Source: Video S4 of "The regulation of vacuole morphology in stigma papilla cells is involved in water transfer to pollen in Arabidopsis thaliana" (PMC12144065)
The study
The authors film vacuoles in papilla cells, the elongated cells on the stigma that receive pollen, before and after pollination, after chemical treatments and in a mutant, and separately measure pollen hydration.

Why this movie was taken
It is one of a set comparing mock treatment with chemicals reported to affect vacuoles in other plant cells. Here an unpollinated papilla cell (Col-0 background) was treated with 500 µM E-64d. The cell expresses 35Spro-TTS::GFP (green), which marks the tonoplast, the membrane around the vacuole; vacuole interiors are unlabelled. Single panel, live confocal imaging, one medial optical slice, a frame every 10 s, printed clock 0 to 590 s. Scale bar 10 µm. In the paper's figures the cell tip is at the top; this is probably true here.

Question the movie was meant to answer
What do the vacuoles in a papilla cell look like under this treatment, and how, if at all, do their shape and arrangement change over about 10 min?

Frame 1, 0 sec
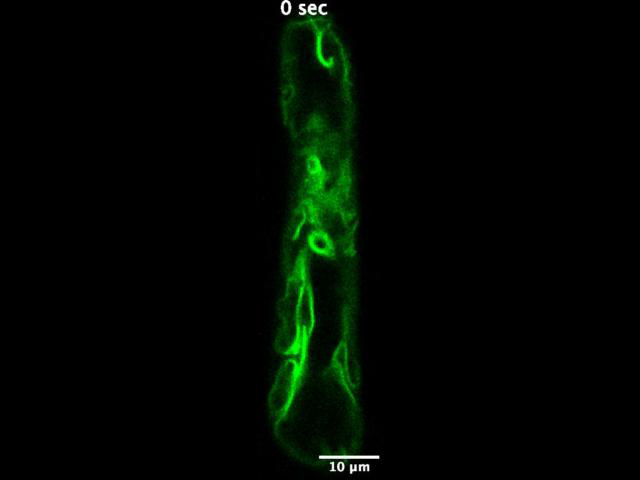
A stigma papilla is a single elongated cell that captures pollen and supplies it with water. Its vacuoles hold much of the cell's water and solutes, and the tonoplast controls their exchange with the cytoplasm. In plant cells generally, actin, membrane fusion and turgor keep reshaping this membrane. E-64d enters cells and inhibits cysteine proteases, including vacuolar ones; in other plant cells such inhibitors let undegraded autophagic material build up. The test here is whether vacuole form or motion looks altered, which needs the mock movie for comparison.

At the start, this unpollinated cell has a complex vacuolar system rather than one smooth sac. TTS-GFP outlines large, dark lumens toward the probable tip and in the lower half. Between them lies a middle zone of hazy signal, probably cytoplasm crowded with membranes, some cut obliquely. Along one flank, tonoplast sheets enclose narrow, lens-shaped compartments and look brightest where they converge, probably because membranes lie close together. A curled membrane projects into the tip lumen, and a thick-walled ring about 4 µm across sits mid-cell; the ring could be a small vacuole or a folded tonoplast "bulb". One optical slice cannot show which compartments connect out of plane, and one frame cannot attribute this arrangement to E-64d.

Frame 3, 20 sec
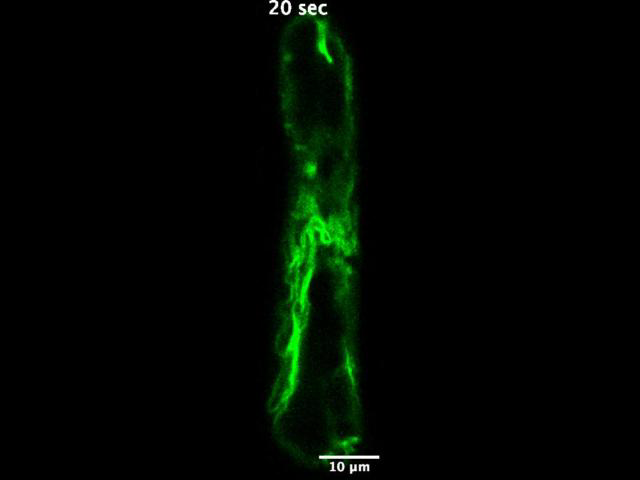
The tonoplast is being refolded within seconds, so E-64d has not frozen it, while the two large lumens keep their places. By 10 s the mid-cell ring has become an elongated, folded loop, and by 20 s only narrow loops lie there, arching over to meet the flank sheets. That weakens the idea of a round, separate vacuole and favours a pliable fold of tonoplast, although a vacuole leaving the optical slice could look similar.

Along the flank, the lens-shaped compartments narrow and their membranes draw into a tight, brighter bundle. The opposite wedge of membrane thins too, and the hook in the tip lumen straightens but stays anchored at the apex. A folded membrane enters the plane near the base by 10 s and remains.

Actin-myosin streaming in the cytoplasm between compartments is probably pulling these sheets along; nothing here shows fusion or water loss. Whether the pace is normal needs the mock cell.

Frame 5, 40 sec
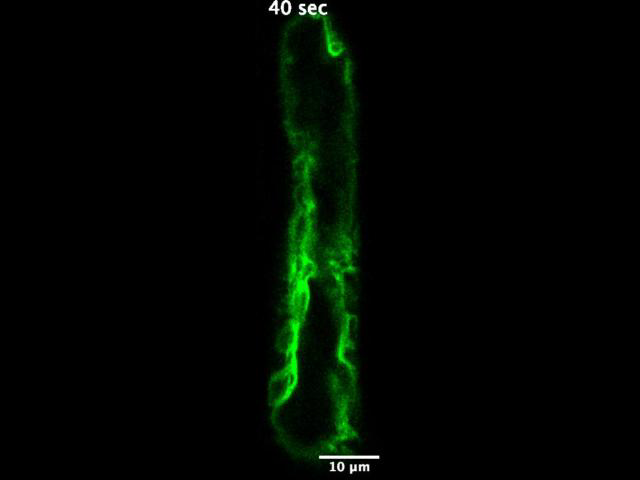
The membrane-rich middle zone is clearing from the cell's centre, so it was a movable partition, not a fixed boundary. The arch that spanned mid-cell at 20 s shrinks toward its flank by 30 s, and by 40 s only faint haze separates the tip and lower lumens. They may be two parts of one vacuole joined by a neck, but a thin septum or out-of-plane membrane could be missed, so this is not evidence of fusion.

Tonoplast now lines both flanks. On the first, a hazy patch above the old arch resolves into paired membranes reaching about 10 µm farther tipward, probably sheets turning edge-on or being carried by streaming. A basal compartment also reopens there, so the earlier narrowing was reversible. Along the opposite flank, folds appear from base to mid-cell. The tip hook curls into a small ring while staying anchored, again showing how a flexible fold can mimic a separate vacuole.

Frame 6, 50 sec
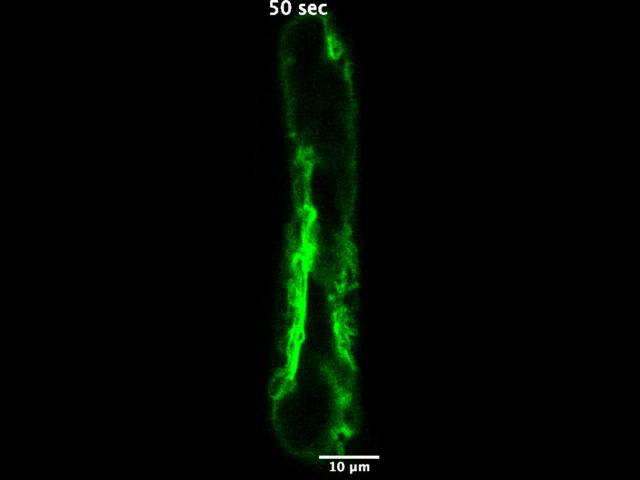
The tonoplast along the first flank is being pulled or pressed into a taut stack, while the opposite flank loosens into finer folds. The lens-shaped compartment that bulged mid-cell at 40 s has flattened, and its curved inner membrane now belongs to a nearly straight bundle about 20 µm long bordering the lower lumen. Between this bundle and the cell edge, small loops persist, so the compartments there are compressed or subdivided rather than all lost. The brightness probably reflects stacked membranes, since 10 s is too short for much new TTS-GFP. Alignment along actin cables would explain the straightness, but actin is unlabelled.

On the opposite flank, the single angular fold gives way to several short, frayed strands, consistent with streaming cytoplasm corrugating the membrane. Faint haze still caps the lower lumen, so an oblique septum may remain and continuity with the tip lumen stays unproven. The tip ring flattens slightly but stays anchored.

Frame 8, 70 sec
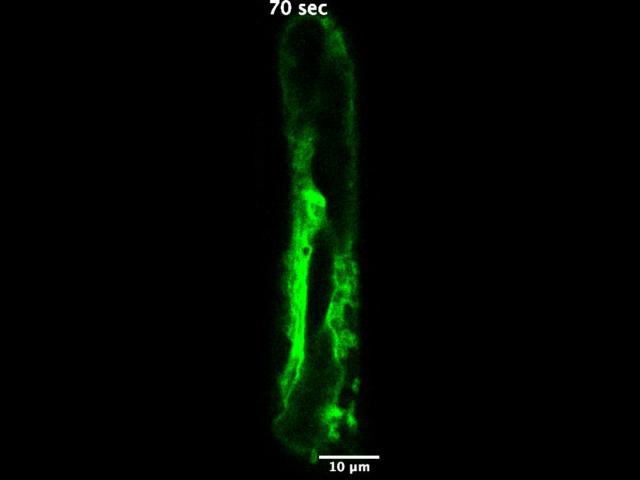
The tonoplast on the two flanks is now taking different forms: a packed bundle on the first, a foam-like set of small chambers on the other. On that opposite flank, the frayed strands gather into a smooth curved sheet by 60 s, then open into linked chambers about 1-3 µm wide by 70 s. The strands were therefore probably chamber walls cut obliquely, not just corrugations. A corner of this network juts into the lower lumen, as if cytoplasmic strands were pulling it.

The first flank's bundle thickens at its tipward end into a blunt knob around a small lumen, advancing about 2 µm, probably carried by streaming. A 1.5 µm ring beside it at 70 s could be a small vacuole or a fold. The bundle's basal loop meanwhile collapses to a slit.

The tip ring collapses, then becomes a diffuse patch, so it was transient, probably a fold now lying obliquely. Fainter haze in the basal lumen suggests a slanting membrane there. Neither fusion nor fission is shown.

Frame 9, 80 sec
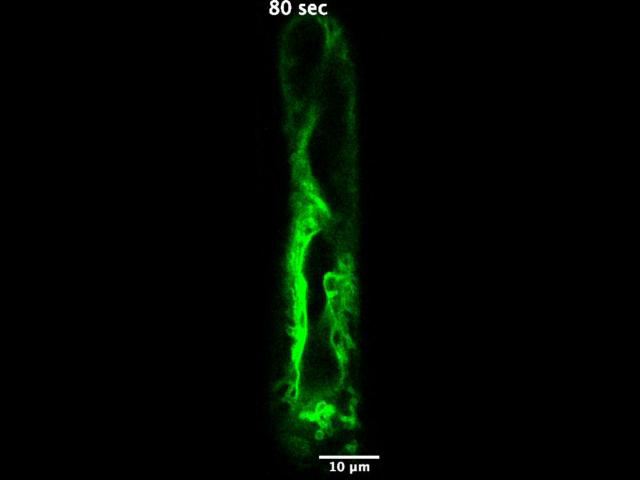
The tonoplast at the cell base is gathering into a cluster of small, linked loops that reaches across the cell, so the basal end of the lower lumen is now crowded. The compact clump beside the opposite flank at 70 s now extends about 4 µm toward the first flank and contains rings about 1-2 µm wide. Streaming probably carried these folds or small vacuoles inward, though a slight focus shift could also reveal them. They are not evidence of fragmentation or of E-64d-induced bodies, because TTS-GFP does not show vacuole contents.

The first flank's bundle straightens at its base, where a small loop reopens. At its tipward end the blunt knob becomes a pointed fold, and the haze beyond it sharpens into a strand running toward the tip, consistent with pulling along the cell axis. The opposite flank's foam-like chambers are drawn into longer strands, with one open loop facing the lumen, so that pattern was also short-lived.

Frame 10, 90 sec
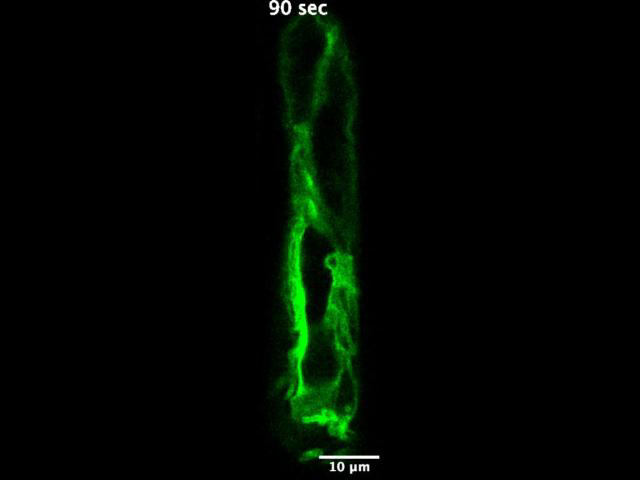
The tonoplast now forms a long partition through the tip lumen. A strand descends from the apical attachment site to near the point where the first flank's strand was reaching at 80 s, separating a closed-looking chamber from a longer one beside it. The two strands may have met, or a sheet may have swung into the optical slice; 10 s sampling cannot distinguish these, so this is not evidence that the vacuole divided.

On the opposite flank, the open loop becomes a tighter ring about 2 µm across, and its shoulder moves about 3-4 µm tipward. If it is the same fold, that is roughly 0.3-0.4 µm/s, plausible for actin-myosin streaming. Diffuse signal behind it probably comes from tonoplast lying nearly face-on.

At the base, the small rings collapse into a compact band beneath a hazy, probably slanting sheet, so the clustered loops were short-lived there. A faint oblique septum again caps the lower lumen, supporting a lasting partition rather than a fully open neck.

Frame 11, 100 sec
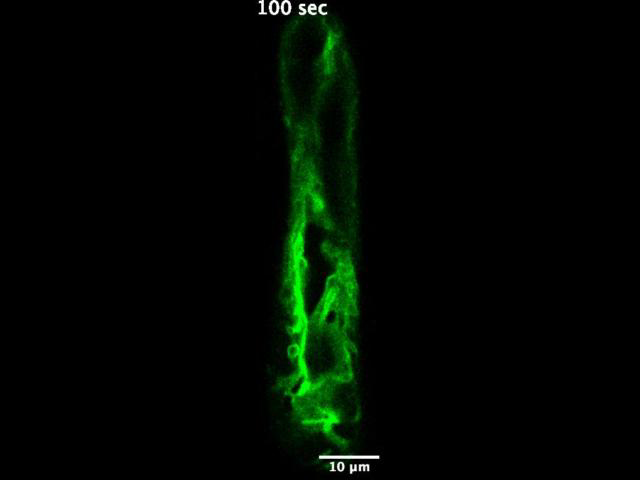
The tonoplast is now dividing the lower lumen in this slice. From the opposite flank, a sheet with paired, nearly parallel membranes slants across to the first flank's bundle. Tipward of it the lumen tapers to a wedge; basally, a hazy, rounded chamber is closed off by a cross-sheet. Streaming cytoplasm probably swung the flank's chamber walls inward, though a tilted sheet entering the plane would look the same, so this is not proof of fission.

The 2 µm ring on that flank has dissolved into haze, and the inner wall of the chamber basal to it is gone, so these enclosures were also short-lived. Along the first flank, a new ring just under 2 µm wide appears outside the bundle, and the basal slit there reopens; the ring could be a small vacuole or a fold. The basal band thins and gains a forked end.

In the tip, the long partition fades to a faint line while its apical segment stays bright, which favours a tilting sheet over a newly built wall.

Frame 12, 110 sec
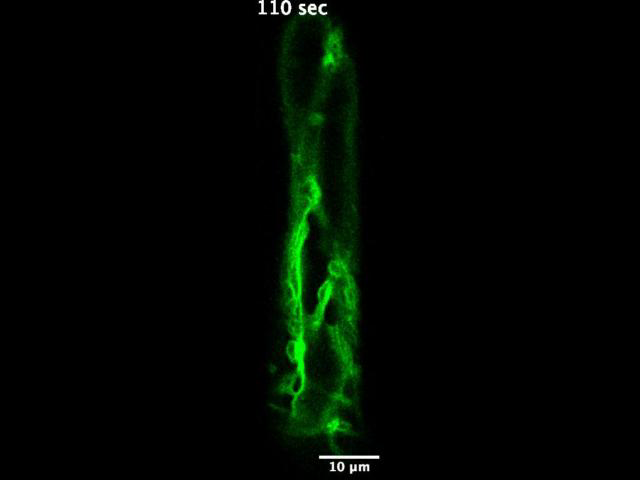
The cross-sheet that closed off the basal chamber at 100 s has gone from this slice, so the dark lumen extends farther basally. The haze beneath it thins but has not cleared, and a fainter sheet level with the basal clump still closes the lumen short of the cell's basal end. The closed chamber was therefore a brief arrangement, probably a slanting sheet that streaming swung aside or carried basally, though tilting out of focus would look the same; vacuole fusion is not shown. The basal band also draws back into a compact clump beside the opposite flank.

The sheet slanting across the lower lumen narrows to an arm of small linked loops, one rounded at its flank end, and its other end now seems to stop just short of the first flank's bundle. Along that bundle, membranes separate around slender compartments, the basal slit becomes a smooth oval with a trailing strand, and the outer ring lengthens to about 4 µm against the bundle, more like a flexible compartment than a rigid body.

At the apex, the anchored fold breaks up into tiny loops, and a faint 2 µm patch appears on the partition.

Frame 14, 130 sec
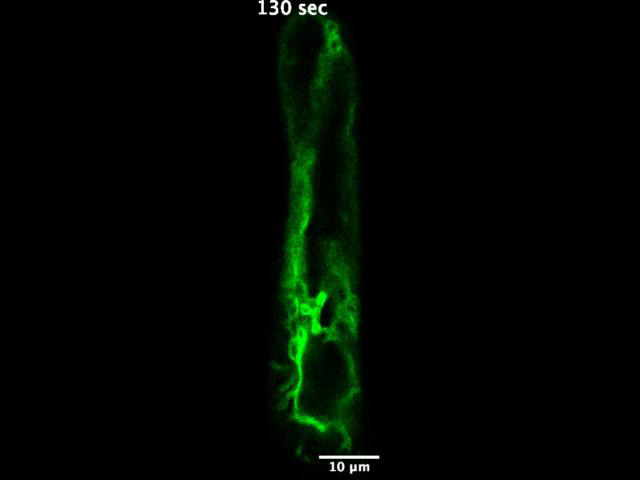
The cytoplasmic arm crossing the lower lumen has shifted its attachment from one flank to the other. By 120 s, a smooth, U-shaped tonoplast joins its end to the first flank's bundle, as expected where a transvacuolar strand merges with peripheral cytoplasm. By 130 s the arm is a short, branched knot against that flank, with a ring about 1.5 µm wide and a blunt end that no longer reaches the opposite flank in this slice. Streaming or membrane tension probably drew it across; tilting out of plane could also shorten it.

At the base, the clump spreads into a sheet meeting the first flank's strand, and the lumen now ends several micrometres short of its position before 80 s. With a cross-sheet below the knot, the sheet nearly encloses a rounded chamber about 8 µm wide, so basal partitions recur rather than simply disappear. No division is shown.

Outside the first flank's bundle, short tonoplast prongs that have appeared since 80 s now form a fan of fingers up to about 4 µm long, reaching the cell edge. They are probably narrow vacuole branches, or sheets seen edge-on, in the peripheral cytoplasm.

The bundle's tipward half blurs into a broad band reaching about 5 µm farther, probably because its stacked sheets tilt face-on. The apical fold resolves into two small rings, while the partition's patch disappears.

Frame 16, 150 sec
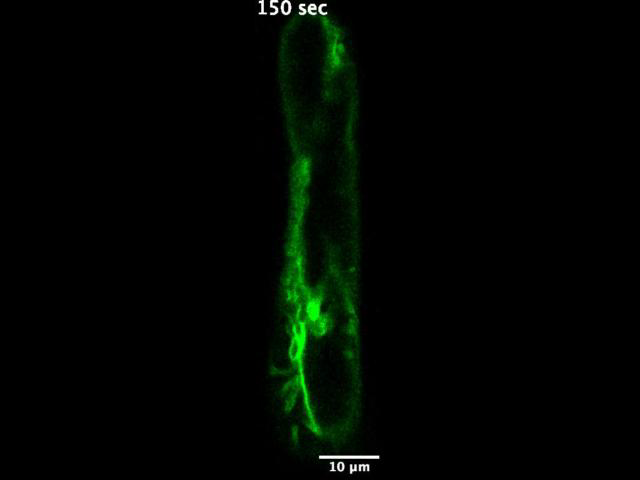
The tonoplast of the transvacuolar arm is collapsing into a compact mass. The branched knot beside the first flank folds into an hourglass by 140 s, losing its open ring. By 150 s it is a dense body about 2 by 3.5 µm, with a fainter, rounded body about 3 µm wide on its basal side. Folded membranes packed together, as in a tonoplast "bulb", probably explain the brightness, although a sheet seen face-on could contribute. Without a content marker, this cannot be called an E-64d-induced body.

The lower lumen reopens in this slice as the cross-sheet disappears and the opposite flank's network fades to a thin lining. At the base, a branched network briefly spans the cell, then is gone, while the first flank's strand straightens obliquely over about 14 µm, as if under tension. The oval compartment outside it persists, and so does the fan of fingers near the cell edge, unlike most small loops here.

The bright part of the tip partition shortens toward the apex, leaving gathered folds there, but a faint oblique sheet still crosses the tip lumen about 20 µm from the apex. The partition has therefore weakened or tilted rather than gone. No fusion is shown.

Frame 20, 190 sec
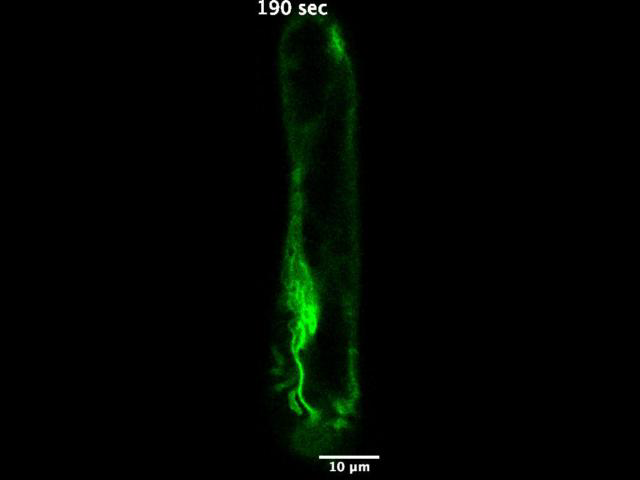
The tonoplast is gathering along the first flank into one spindle-shaped mass, about 15 µm long and 5 µm wide, as the compact body beside it joins the bundle. That body stretches lengthwise and opens a basal loop by 160 s, and at 180 s it shows several rings about 1 µm across. It is therefore folded membrane or packed small vacuoles rather than a solid inclusion. The bundle tipward of it thins meanwhile, so streaming probably carries membrane basally, although tilting sheets could contribute.

The oval compartment outside the bundle, which I called persistent, has closed by 160 s. The strand below becomes wavy, suggesting its tension has relaxed.

At the base, a smooth sheet spans the cell at 160 s, breaks into scattered pieces, returns as a branched network at 180 s, then parts again, leaving a cluster at the opposite flank. Basal partitions thus keep recurring within 10-20 s.

Other boundaries last longer. A faint oblique sheet stays across the tip lumen through 190 s, closing an apical chamber about 7 by 16 µm, and the fingers near the first flank's edge bend and branch but remain. E-64d still permits rapid remodelling; no fusion or fission is shown.

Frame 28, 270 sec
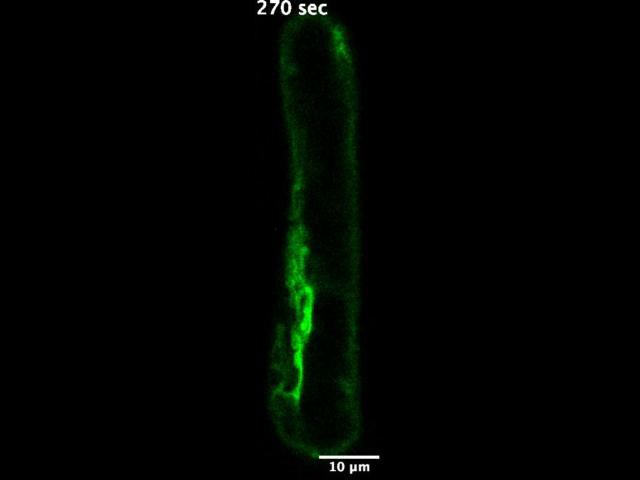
The vacuole system is simplifying at the base while folded tonoplast stays concentrated along the first flank, and remodelling is slowing across the whole cell, with roughly 40% less change between frames by 240-270 s than in the first minute. Streaming has probably slackened, though fewer folds in the slice would also lower this measure. At 200 s a hazy, rounded cap fills the base; by 220 s tonoplast outlines a dark chamber there, and the lumen's end is back near its position before 80 s. A thin arc still closes the chamber at 230 s, then fades until barely traceable by 260 s. Lumen has probably moved into the space, though slight refocusing could contribute and fusion is not shown.

Not every partition is brief. A faint transverse sheet crosses the lower lumen at almost the same mid-cell level from 200 to 270 s, while the tip lumen's oblique sheet fades by about 240 s.

The first flank's strand forks, closes into a small triangle by 220 s, then becomes one smooth curve running into the basal lining by 240 s. It bends again by 260 s, leaving a three-way junction at 270 s, as expected of a shifting, anchored fold. The fingers outside it persist.

The spindle loosens into visible rings and lengthens to about 20 µm, with an elongated loop facing the lumen, supporting packed folds or small vacuoles over a solid inclusion. The apical patch persists.

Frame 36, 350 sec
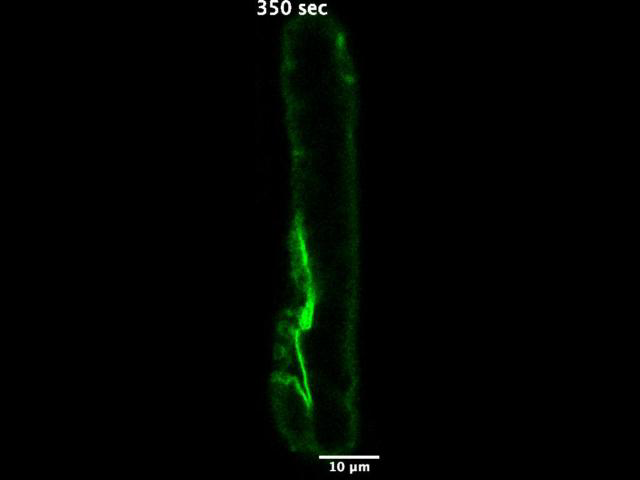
The folded tonoplast is condensing toward the middle of the first flank, and its tipward end draws back steadily by about 6 µm from 280 to 350 s. That is roughly 0.1 µm/s, slower than the earlier shifts, so sustained tension or a slow net drift probably adds to streaming. The loop facing the lumen narrows, becomes a hook by 300 s and a chain of small rings by 310 s, then packs into a dense, blunt club by 350 s. Its brightness thus again marks folded membrane, not a solid inclusion.

The strand below straightens, as if pulled between this mass and the basal junction. Behind it, the long-lived fingers near the cell edge shorten and round up into loops and rings about 1-2 µm wide by 340-350 s; they could be small vacuoles or cross-cut tubes.

The transverse sheet across the lower lumen fades by about 320 s, so the tip and lower lumens look continuous in this slice. A faint lengthwise sheet divides the basal lumen from 340 s, ending the quiet phase there. The apical patch stretches and splits into two spots about 6 µm apart. No fusion or fission is shown.

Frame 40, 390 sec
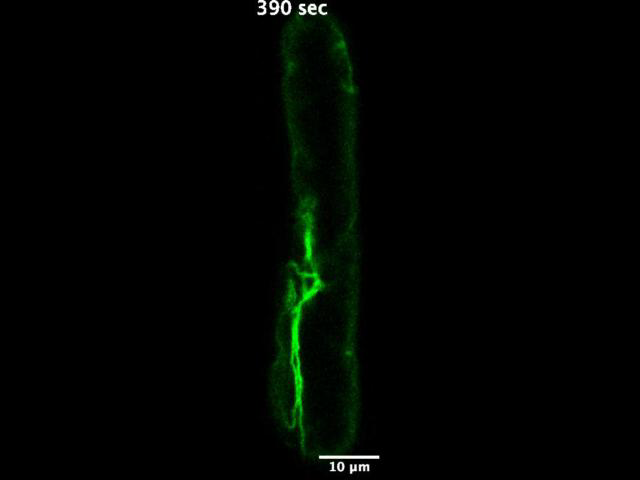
The folded tonoplast along the first flank is unpacking, and a long partition now separates a narrow outer compartment from the lower lumen. The dense club opens to show small rings by 360 s, loosens into a mesh, then shifts about 3-4 µm tipward between 370 and 380 s. By 390 s it is a triangle around a 2 µm lumen, further evidence against a solid inclusion. The mass's tipward end also advances about 3 µm, so the basal drift I described was not sustained.

The strand below roughly doubles in length, to about 25 µm, narrowing from a V to closely paired membranes that reach the base. Folds released from the club may supply it, or a sheet may have turned edge-on; streaming or tension could do either. The small rings outside it give way to a spindle-shaped patch and a smoother lumen, perhaps by unfolding or leaving the plane; fusion is not shown. The tip lumen changes little.

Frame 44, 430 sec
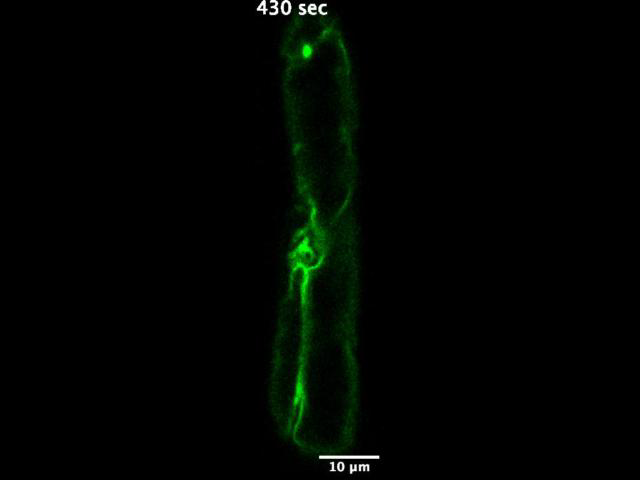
The folded tonoplast on the first flank first unfolds and then rolls into a rounded bulb, while the septum below it stays stretched to the base. The triangle opens into elongated loops by 400 s and a ladder of small chambers by 410 s, then tightens to a knot at 420 s. By 430 s one curved membrane partly encloses denser folds in a body about 6 µm across, slightly farther tipward. Nested membranes fit a tonoplast "bulb", though packed small vacuoles could look similar. The long septum splits into paired sheets at 410 s and narrows again, so the outer compartment remains separate here.

At the apex, a new strand swells into a bead at 420 s, then appears as a bright spot 1.5-2 µm wide. It could be a compact fold or a strand seen end-on; without a content marker, it cannot be called an E-64d body.

A sheet from the opposite flank now slopes toward the bulb with haze behind it, so cytoplasm is probably returning mid-cell and narrowing the tip lumen's neck. No fusion or fission is shown.

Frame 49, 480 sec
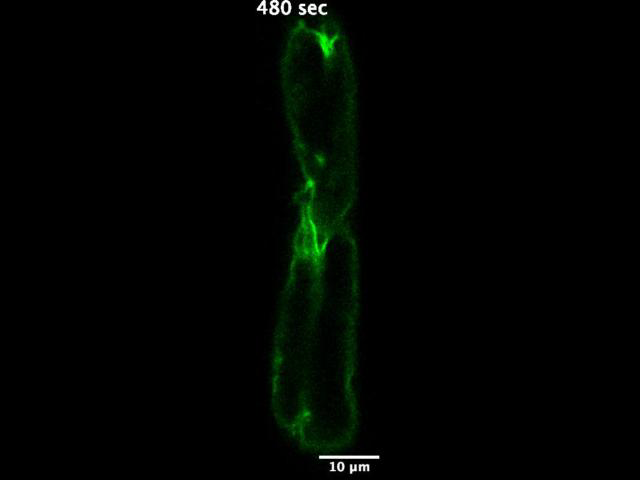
The tonoplast partitions are being rearranged: the lengthwise septum in the lower lumen leaves this slice while a mid-cell boundary takes shape. The septum is sharply paired at 440 s, then fades from mid-cell toward the base, leaving only a small basal clump by 480 s. A faint band still marks its path, so the sheet has probably tilted or slid out of plane rather than dissolved, and the two lower compartments have not necessarily fused.

The bulb lasts only briefly. It opens into loops by 440 s, repacks at 450 s, and becomes a U- then V-shaped fold by 470 s. The sheet from the opposite flank reaches this region, and haze spans the gap between the tip and lower lumens, supporting returning cytoplasm.

At the apex, the bright spot joins branching strands by 450 s, and by 460 s a curved sheet, brightest on one side, closes off a rounded chamber about 8 µm wide. By 470 s that sheet is gone from the slice, leaving a short bright streak, and by 480 s a forked fold hangs from the apex. The chamber was thus brief, and the changing form favours folded membrane over an inclusion. A cross-sheet in the outer compartment appears at 440-450 s and is gone by 460 s.

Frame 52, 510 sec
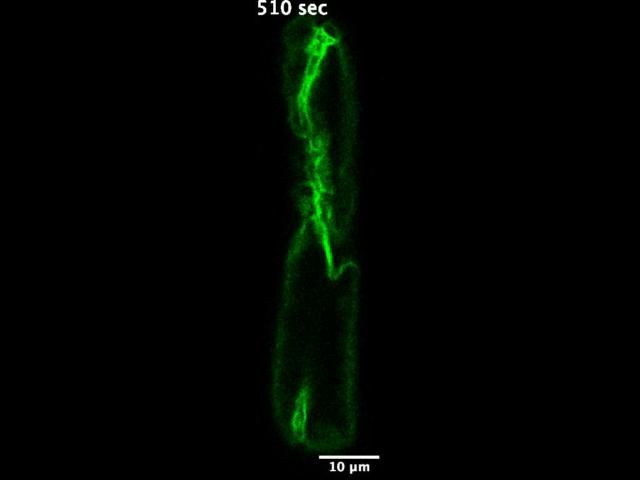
Cytoplasm enclosed by tonoplast now probably runs through the tip lumen as a strand from the apex to mid-cell. The apical fold opens into a V by 490 s with a faint trail toward the base, thickens into a dense band by 500 s, and by 510 s is a ladder-like pair of membranes meeting the mid-cell folds. Its bright end advances about 12 µm in 30 s, roughly 0.4 µm/s, plausible for actin-myosin streaming. A sheet tilting into the slice could look similar, especially as the apical outline also shifts.

At mid-cell, the V-shaped fold repacks, then draws into a taut strand pointing basally, hooked to the opposite flank by a curved membrane. With the arching membranes at 490-500 s, this supports a cytoplasm-filled boundary between the tip and lower lumens, although connection out of plane remains possible.

The basal clump rises into a peaked fold, then a slender loop about 9 µm long, probably a tonoplast-lined finger of cytoplasm. Remodelling thus remains fast late under E-64d; no fusion or fission is shown.

